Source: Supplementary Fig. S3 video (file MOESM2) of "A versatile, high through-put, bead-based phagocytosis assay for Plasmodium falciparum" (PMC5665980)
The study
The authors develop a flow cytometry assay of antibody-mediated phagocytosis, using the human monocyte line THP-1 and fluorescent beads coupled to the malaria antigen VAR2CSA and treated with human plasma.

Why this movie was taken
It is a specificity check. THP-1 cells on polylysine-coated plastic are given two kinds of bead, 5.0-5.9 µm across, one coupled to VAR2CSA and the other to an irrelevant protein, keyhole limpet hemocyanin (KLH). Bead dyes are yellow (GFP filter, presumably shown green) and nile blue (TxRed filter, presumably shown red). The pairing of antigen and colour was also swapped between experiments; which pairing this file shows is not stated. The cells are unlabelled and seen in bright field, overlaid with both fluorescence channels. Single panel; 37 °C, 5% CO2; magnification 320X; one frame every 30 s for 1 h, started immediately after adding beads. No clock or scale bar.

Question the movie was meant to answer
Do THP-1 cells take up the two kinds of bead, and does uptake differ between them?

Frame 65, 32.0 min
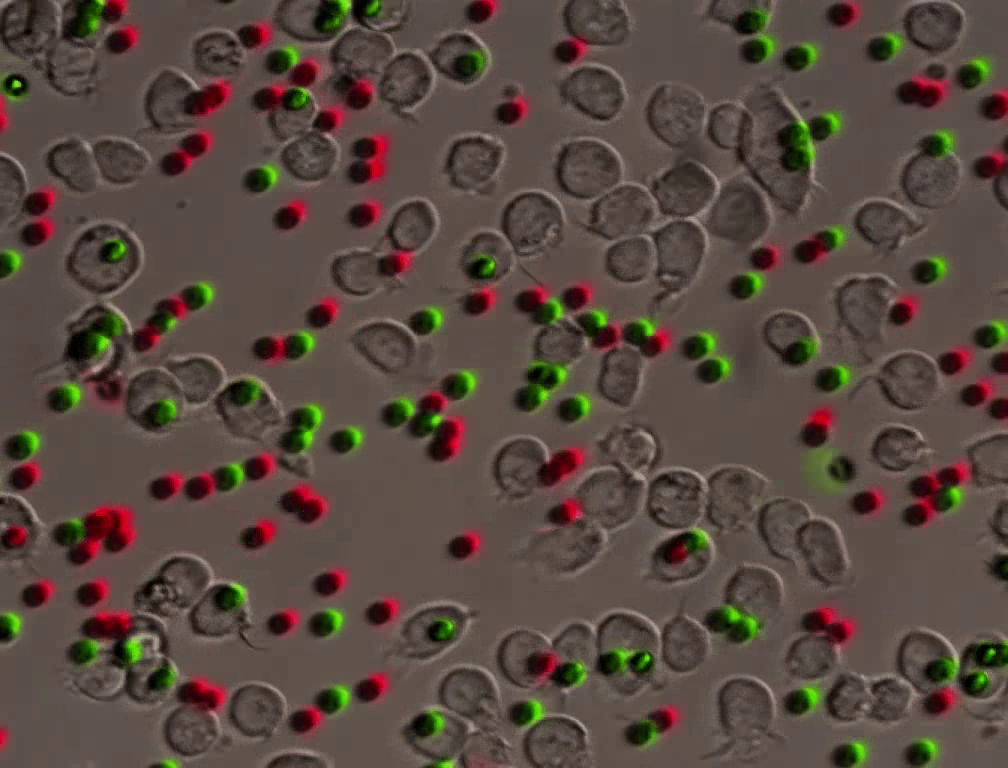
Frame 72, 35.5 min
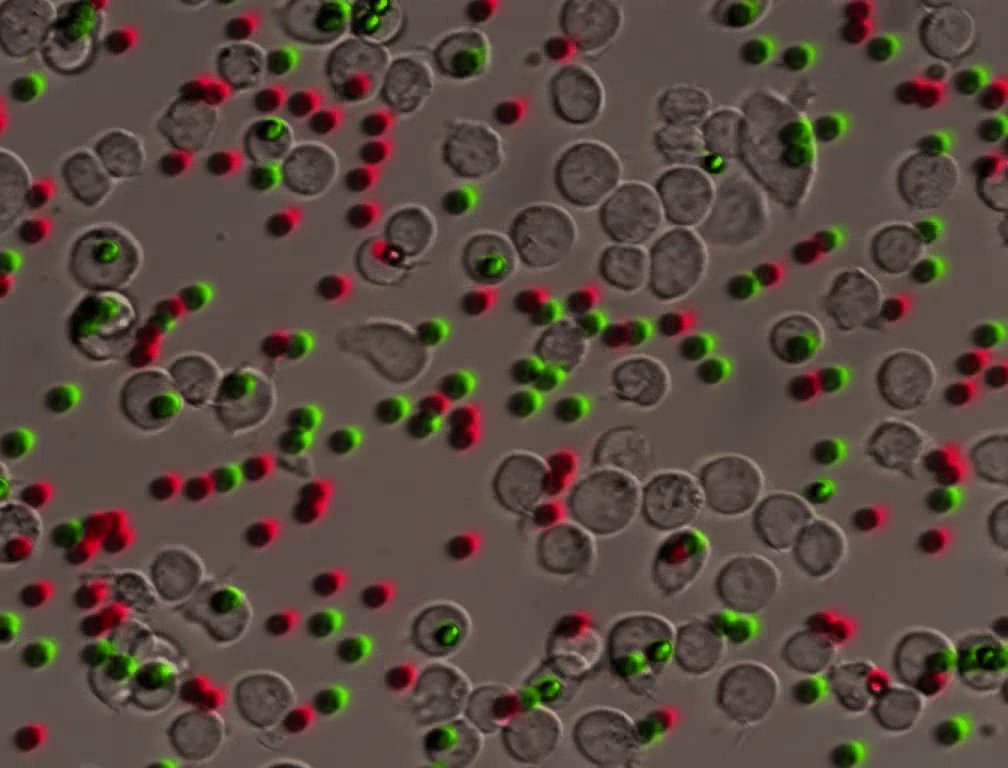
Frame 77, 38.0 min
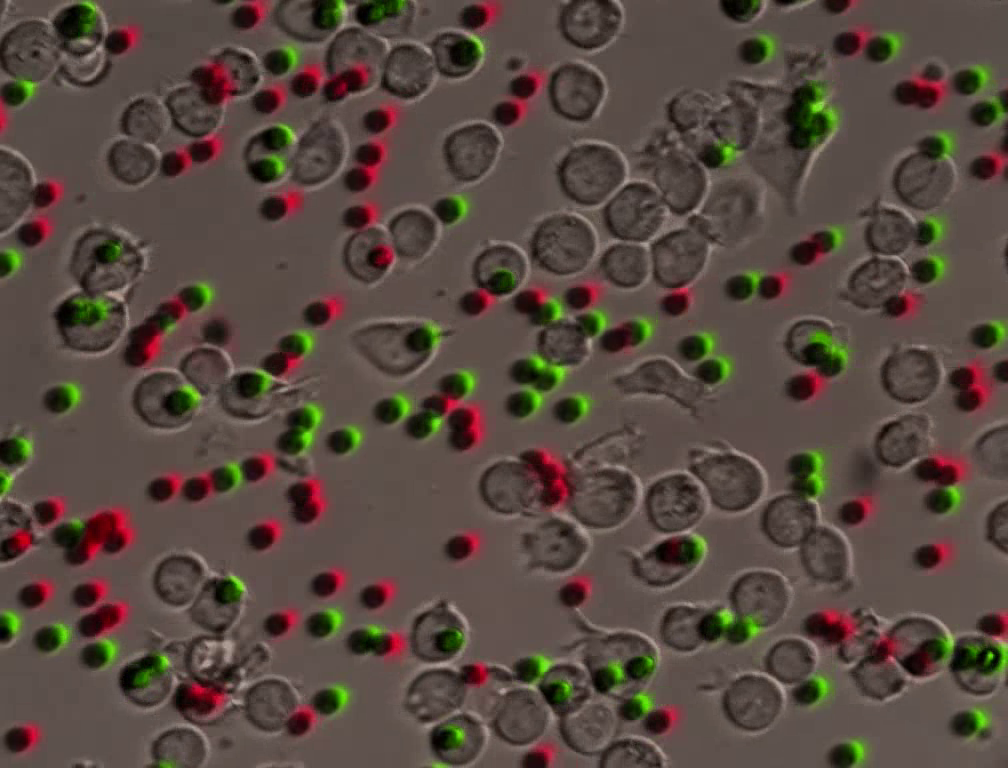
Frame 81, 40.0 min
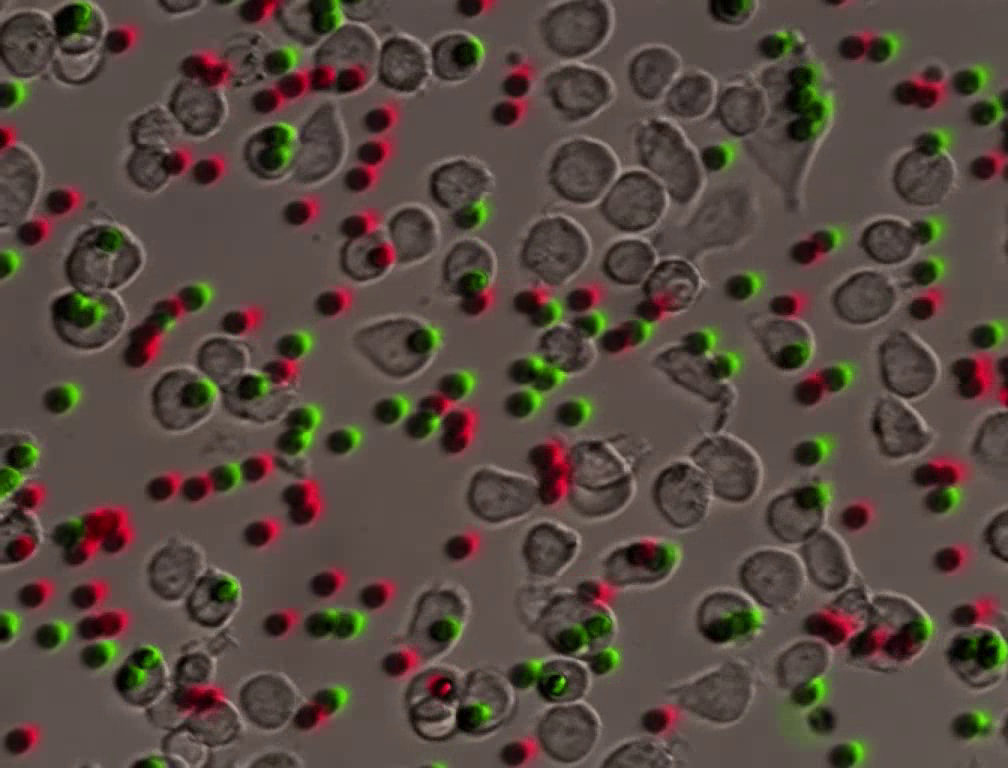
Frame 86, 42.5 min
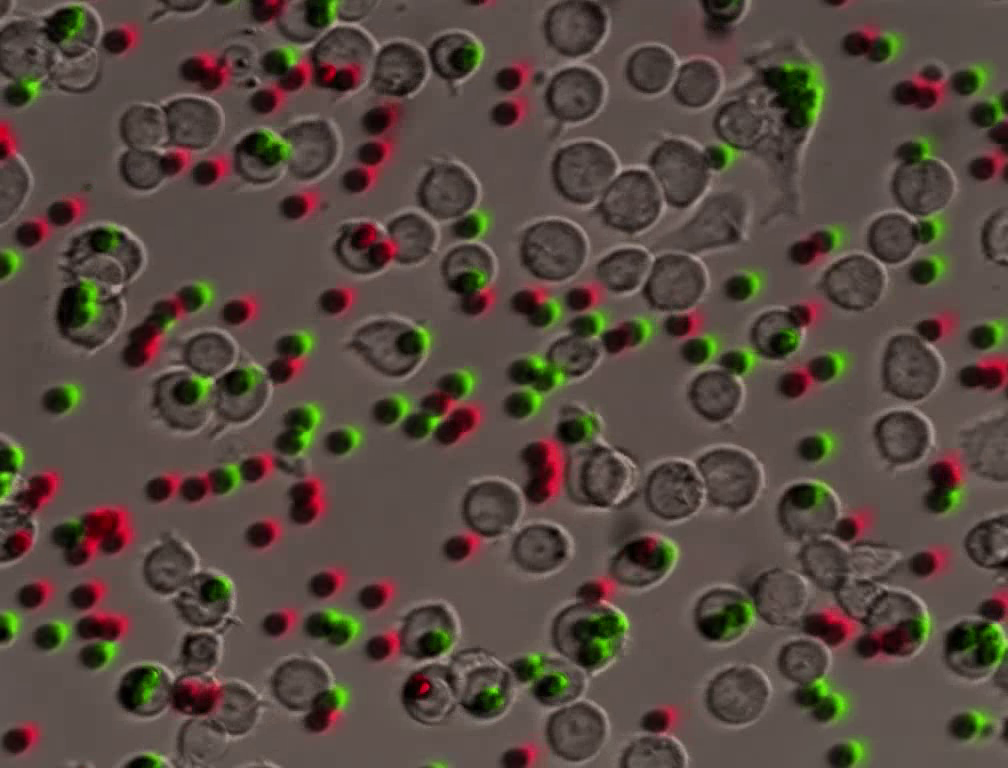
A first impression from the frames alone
Uptake of the disfavoured bead appears only in the second half hour, including in empty cells. Seen: before about 30 min no nile blue bead is convincingly inside a cell despite many contacts; likely captures follow at about 31, 45, 47.5 and 59.5 min, some in previously empty cells. Hitchhiking with a GFP-filter bead cannot explain those. Inference: selectivity may weaken with time because cells become primed, because protein builds up on the beads, or because control beads carry little IgG and need longer contact. Simple exposure is a strong competitor: beads of both kinds keep settling, so late contacts are more numerous and longer. If real, assay duration would affect specificity.

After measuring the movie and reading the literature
Control beads are eaten, but only late
In one malaria phagocytosis movie, human monocytes took up none of the control beads in the first half hour and about nine to eleven in the second, although the paper says that only the malaria-antigen beads were taken up; why this changes is untested.

Untested first: no movie here has Fc block, fresh beads on pre-plated cells, or a measure of IgG on the beads, so the cause cannot be settled. The only other movie did not repeat the effect (0 of about 15 KLH beads, few uptake events of any kind).

Monocytes should eat antibody-carrying beads and leave others. The S3 legend pairs VAR2CSA with green and KLH with red in the video that this file appears to be.

The observation holds in this field. No red bead is inside a cell at 0, 15, 22.5 or 30 min, and 68 early red bead-views show no lasting capture. About five are inside at 37.5 min, nine at 45 and ten to thirteen at 60. I dated 11 captures in 10 cells from 31 to 59.5 min; seven of these cells showed no green bead. Green beads rose by about 21 before and 24 after 30 min, so the ratio moved from 21:0 to 24:11 (p = 0.004; 0.033 if only seven red events count). Counts were by eye, unblinded and partly clustered.

More contact does not readily explain it: red contact time is about 502 and 618 bead-minutes in the two halves (p 0.001-0.016), though tracking is rough. Longer contact does not either. Late captures mostly follow contact within 1-5 min. Of 14 automatic early contacts of eight minutes or more, about ten survive inspection, none with capture. Bead E was visited by several cells at 16-27 min, even overlapped twice, and left; at 44-49 min it was taken.

My first explanation, that plated cells become hungrier in general, fails. VAR2CSA uptake per contact-minute is flat, 0.029 then 0.027 (p = 0.88), and the late uptake in the swapped movie reflects late contact. What remains is a change specific to weakly opsonised beads: protein or IgG gained by them, or a lower threshold in cells. A constant low background arriving late by chance stays a real rival at about 30%.

The paper says KLH beads were not taken up in the videos; its flow control shows 2-3% KLH-positive cells at an end point. Fig. 2 has no KLH or time axis. The nearest independent paper opened shows a lone uncoated bead refused by a macrophage, without change over time. New is only the timing, in one movie: KLH beads refused for half an hour, then taken, mostly by cells with no visible VAR2CSA bead. If it repeats, assay length would affect specificity.

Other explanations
1. Constant low background, late by chance and clustering (about 30%). For: S2 gives about 2-3% KLH-positive cells; not repeated in MOESM1; more beads later. Against: p 0.001-0.016 on approximate exposure.
2. General maturation of freshly plated cells (about 10%). For: VAR2CSA uptake is slow in the first 15 min (about +5, then +16). Against: VAR2CSA per-contact rate equal in the two halves, 0.029 v 0.027. The late first uptake in MOESM1 does not help: the captured VAR2CSA beads had little or no earlier contact; one was touched from about frame 43 and taken at about 68-70.
3. Control beads need longer contact (about 5%). Against: quick late captures, about 10 long early contacts without capture.
4. Hitch-hiking or priming by eaten VAR2CSA beads: possible for H, K and perhaps D; 7 of 10 taker cells showed none. Priming by surface contact or soluble factors is untested.
5. Beads above or below cells, or focus step (about 5%). For: cells do pass over beads. Against: captured beads stay within the rim and move with the cell for many frames; about 8 of 11 precede the focus step. Bright field cannot prove closure.

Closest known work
PMC5665980 (opened; source): same movie; reports low KLH uptake at an end point and says KLH beads are not taken up in the videos. Left as new: the 0-then-11 timing.
PMC11596049 (opened, passages; nearest independent paper): a single non-coated bead touching a macrophage was refused while IgG beads entered, and non-coated beads entered when joined to coated ones. Same: selectivity and hitch-hiking. Differs: no change over an hour; here most takers held no opsonised bead.
PMC3530572 (opened, passages): THP-1 uptake of merozoites, low background without immune plasma; no loss of selectivity with time in the passages returned.
Abstracts only: PMC8175083 (Fc receptor ligand spacing sets engulfment), PMC7990916 (bead uptake raises THP-1 LPS response), PMC2527561 (scavenger-receptor uptake of unopsonised beads).

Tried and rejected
My first reading, general maturation of cells, failed two tests: flat VAR2CSA rate per contact, and MOESM1 beads that simply had not been touched. Automatic counts of enclosed beads were rejected because clusters between cells score as enclosed; enclosure was judged by eye. The all-frame classifier run produced no output and the next was cut to 28 sampled frames. Automatic long contacts were audited by eye and reduced from 14 to about 10. The first reader's 31 min date is right (J), but captures exceed the four listed.

